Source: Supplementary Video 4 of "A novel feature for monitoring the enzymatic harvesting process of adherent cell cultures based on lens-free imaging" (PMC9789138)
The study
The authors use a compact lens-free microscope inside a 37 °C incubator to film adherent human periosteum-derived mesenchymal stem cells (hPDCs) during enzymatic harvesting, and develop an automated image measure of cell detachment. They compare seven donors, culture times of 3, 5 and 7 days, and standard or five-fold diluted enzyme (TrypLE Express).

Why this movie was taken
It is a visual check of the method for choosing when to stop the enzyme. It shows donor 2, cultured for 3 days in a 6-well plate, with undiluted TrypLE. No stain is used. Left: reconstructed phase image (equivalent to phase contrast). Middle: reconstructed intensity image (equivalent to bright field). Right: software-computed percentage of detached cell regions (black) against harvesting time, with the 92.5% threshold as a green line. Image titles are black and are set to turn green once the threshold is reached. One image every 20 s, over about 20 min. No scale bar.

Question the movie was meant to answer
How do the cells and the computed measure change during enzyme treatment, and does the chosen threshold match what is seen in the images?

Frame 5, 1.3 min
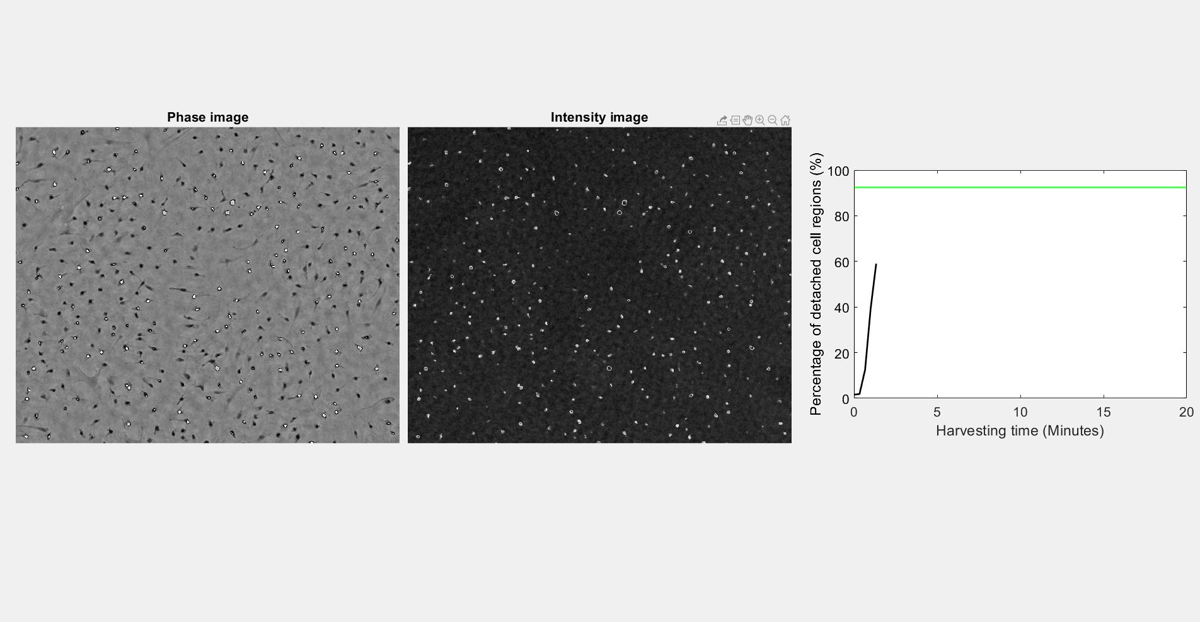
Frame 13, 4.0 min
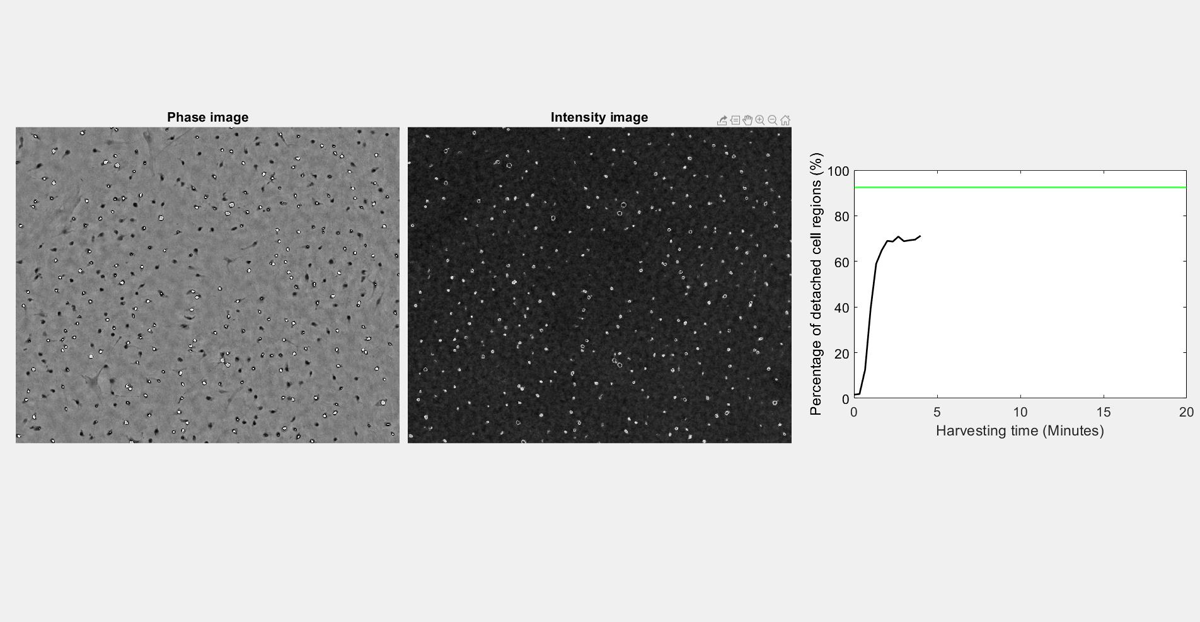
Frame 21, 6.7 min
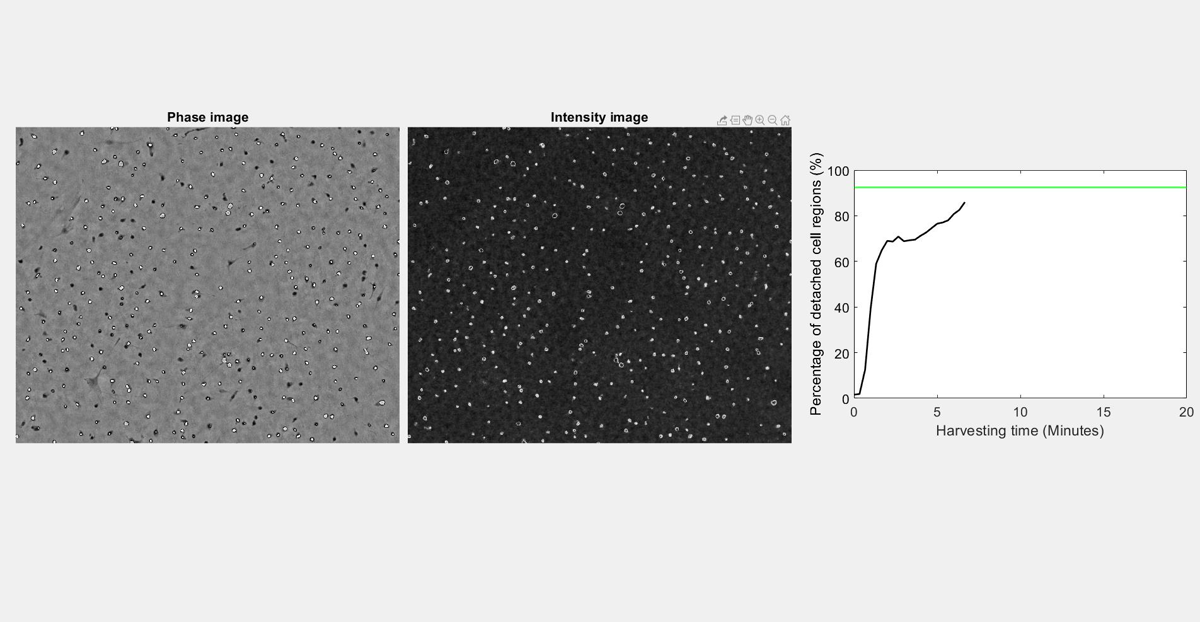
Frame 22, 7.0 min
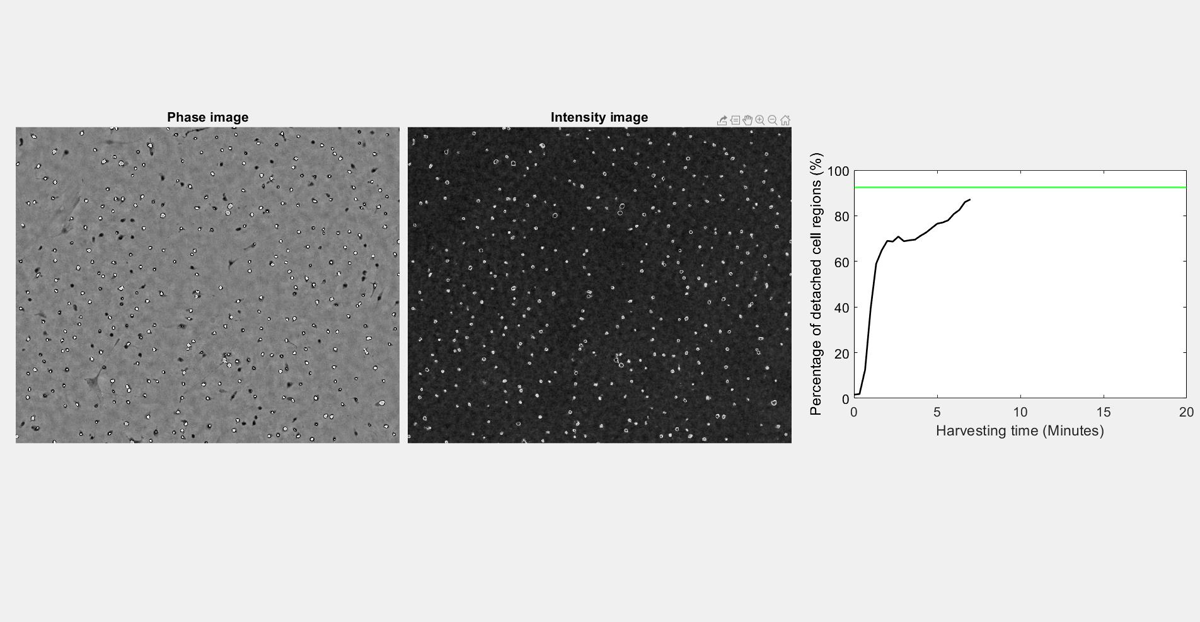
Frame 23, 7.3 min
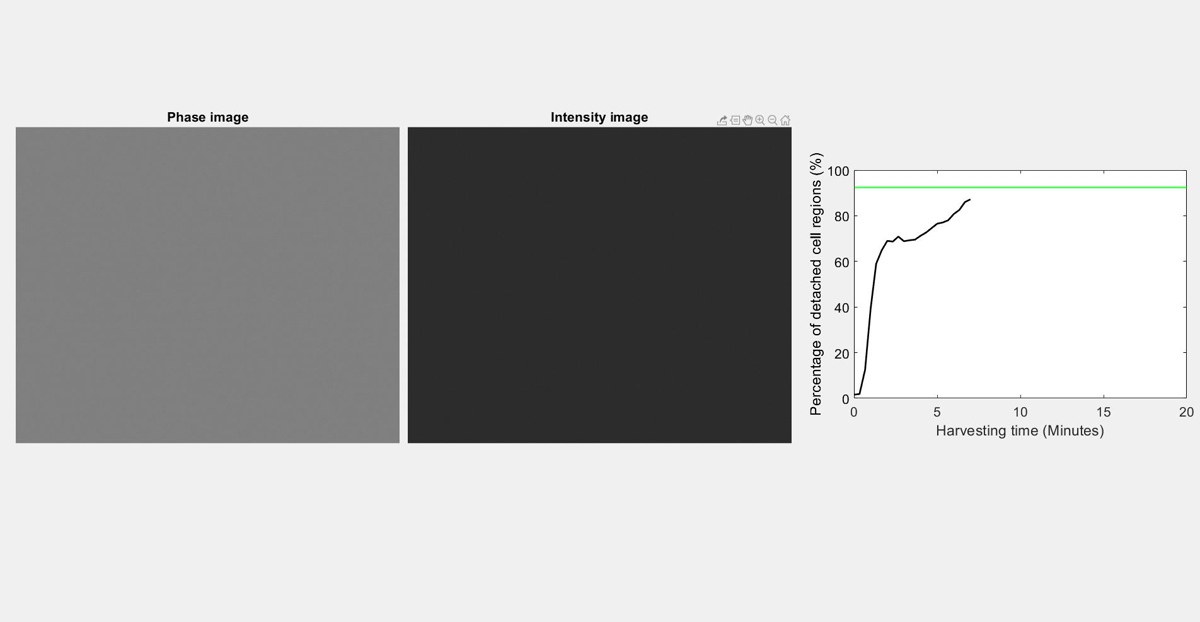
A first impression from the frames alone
Release comes in two waves separated by a two-minute pause near 70%. Frames: the computed measure climbs steeply to about 59% by 1.3 min and stalls at 69-71% from about 2 to 4 min. It then rises again to about 87% by 7.0 min while angular or tailed bodies become compact spots and rings. Established: a spread cell can recoil quickly once adhesions weaken, while retraction fibres and residual adhesions are lost more slowly. Inference: chelation and recoil may act first and proteolysis of residual tethers second. Other options are two cell subpopulations, warming of the added enzyme solution, or the way the software scores half-released cells. A single first-order loss of adhesion would not produce a pause followed by renewed acceleration.

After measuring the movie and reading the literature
Cell release pauses, then resumes, during enzyme harvesting
In this well of stem cells, most tracked cells contract within about 80 seconds of the start, some reach the bright state scored as detached at once, and others reach it only after a pause of about two minutes; the authors already plot this pause and discuss it.

Spread stem cells given enzyme do not let go in one smooth sweep. The authors' measure climbs to about 69% by 2 min, stays at 69-71% until about 4 min, then reaches 87.5% by 7 min. My own scoring of the images shows the same shelf: bodies with a bright core stay at 40-42% from frame 7 to 13, then rise to 69% at frame 22. Object number and position are steady. The pause is real.

What causes it is untested. No movie separates chelation from proteolysis, or either from temperature or from pouring liquid onto a well imaged dry.

The pause is not in everything. The outlines of late cells keep rounding (83 of 124), and the authors' circularity for this well rises smoothly. What stalls is the optical change scored as detachment. A bright core could partly mark cell thickness, and early cells are a little larger.

Single cells partly answer the first reader's question. By 1.3 min, 110 of 110 early and 110 of 124 late cells had contracted to the same darkening level. The late ones then waited as small dark or tailed bodies, mixed in space with the early ones. So different cells make the two waves, but most contract first. The chance that a still-dark cell brightens falls from 8.8% to 2.2% per frame and returns to 8.5%. Fixed fast and slow groups would not do that; I infer early recoil followed by slower loss of residual tethers.

This does not generalise well. In Video 5 early contraction repeats (84 of 86) but the re-acceleration is not significant (p=0.18). In Video 7 only 24 of 52 late cells contract by then, and the re-acceleration is marginal (p=0.04, or 0.11 in long tracks). Continued rounding is not significant in either. A few cells lose the bright core again, fitting 're-attachment', but not significantly more often early than late: 4 of 101 against 1 of 101.

The pause itself recurs in four of five other movies and is missing in fast-detaching donor 6. The source paper plots it in Figs 6, 7 and S2a, names a 'stationary or re-attachment phase' and claims first report. The nearest other paper opened describes sigmoidal trypsin retraction without a pause in the passages read. The finding is true but already published by the authors; the single-cell timing is a small addition from one well.

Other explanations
(1) Static fast and slow subpopulations (authors' reason for two rates), about 20%. For: different cells make the two waves; donors differ; in Videos 5 and 7 the re-acceleration is weak or not significant, so constant-rate groups are not excluded there. Against: in the main movie the rate among still-dark cells rises again 2.2% to 8.5%, which constant-rate groups cannot give. Groups with different delays would fit.
(2) Re-attachment or re-flattening (authors' phrase): about 40% that it contributes. For: 19 bright-to-dark against 23 dark-to-bright changes f7 to f13; in Video 2 the attached mask grows 4982 to 6272 px while the detached mask falls 12046 to 11357 px; Video 7's measure falls 28.5 to about 24%. Against: newly bright cells reverse in 4 of 101 early vs 1 of 101 later (p=0.37), and 10 of 172 vs 1 of 59 in Video 5 (p=0.30).
(3) Temperature, drying or liquid disturbance: about 20% as main cause. The well was imaged dry, then enzyme was added with the incubator opened; no enzyme temperature was found. Fig. S3 covers sensor heating only. Cannot be excluded.
(4) Optical threshold: about 20% as a contributor. The bright core may mark only a phase or thickness limit; early cells are larger (18 vs 15 px), so they might cross it sooner. Fig. 3 shows detached cells without a bright phase core. Against: the separate intensity score also stalls. A global focus change is unlikely (about 5%): bright cells keep their level (107, 102, 101 at f7, f10, f13).

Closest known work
PMC9789138 (source, opened): the same pause in the same well, claimed as first report. Left as new: only the single-cell timing.
PMC4157833 (opened, passages): trypsin retraction of fibroblasts is sigmoidal, time constants of tens of seconds; cells followed until rounded but still attached. Same: fast contraction. Differs: no pause in the passages read.
PMC10165398 (opened, passages): HeLa rounding in Accutase or EDTA needs ROCK; EDTA slower; retraction fibres left. Same: rounding follows partial adhesion loss. Differs: no two waves in the passages read.
PMC3517853 (abstract opening only): trypsin de-adhesion as a contractility assay.
Six searches gave no other report of the pause; that is not proof of absence.

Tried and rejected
Spatial clustering of the late wave: none. Drift or global brightness change: none that matters. Transient contraction then relaxation: first count looked strong (7 of 103 early vs 1-2 per 154-252 later), but newly bright cells compared like for like gave no significant difference and image strips included weak or crowded tracks. Near-synchronous contraction of all cells as a general rule: fails in Video 7. Outline rounding through the pause as a general rule: not significant in Videos 5 and 7. Blank frames (f23, f28, f31) lie outside the pause.

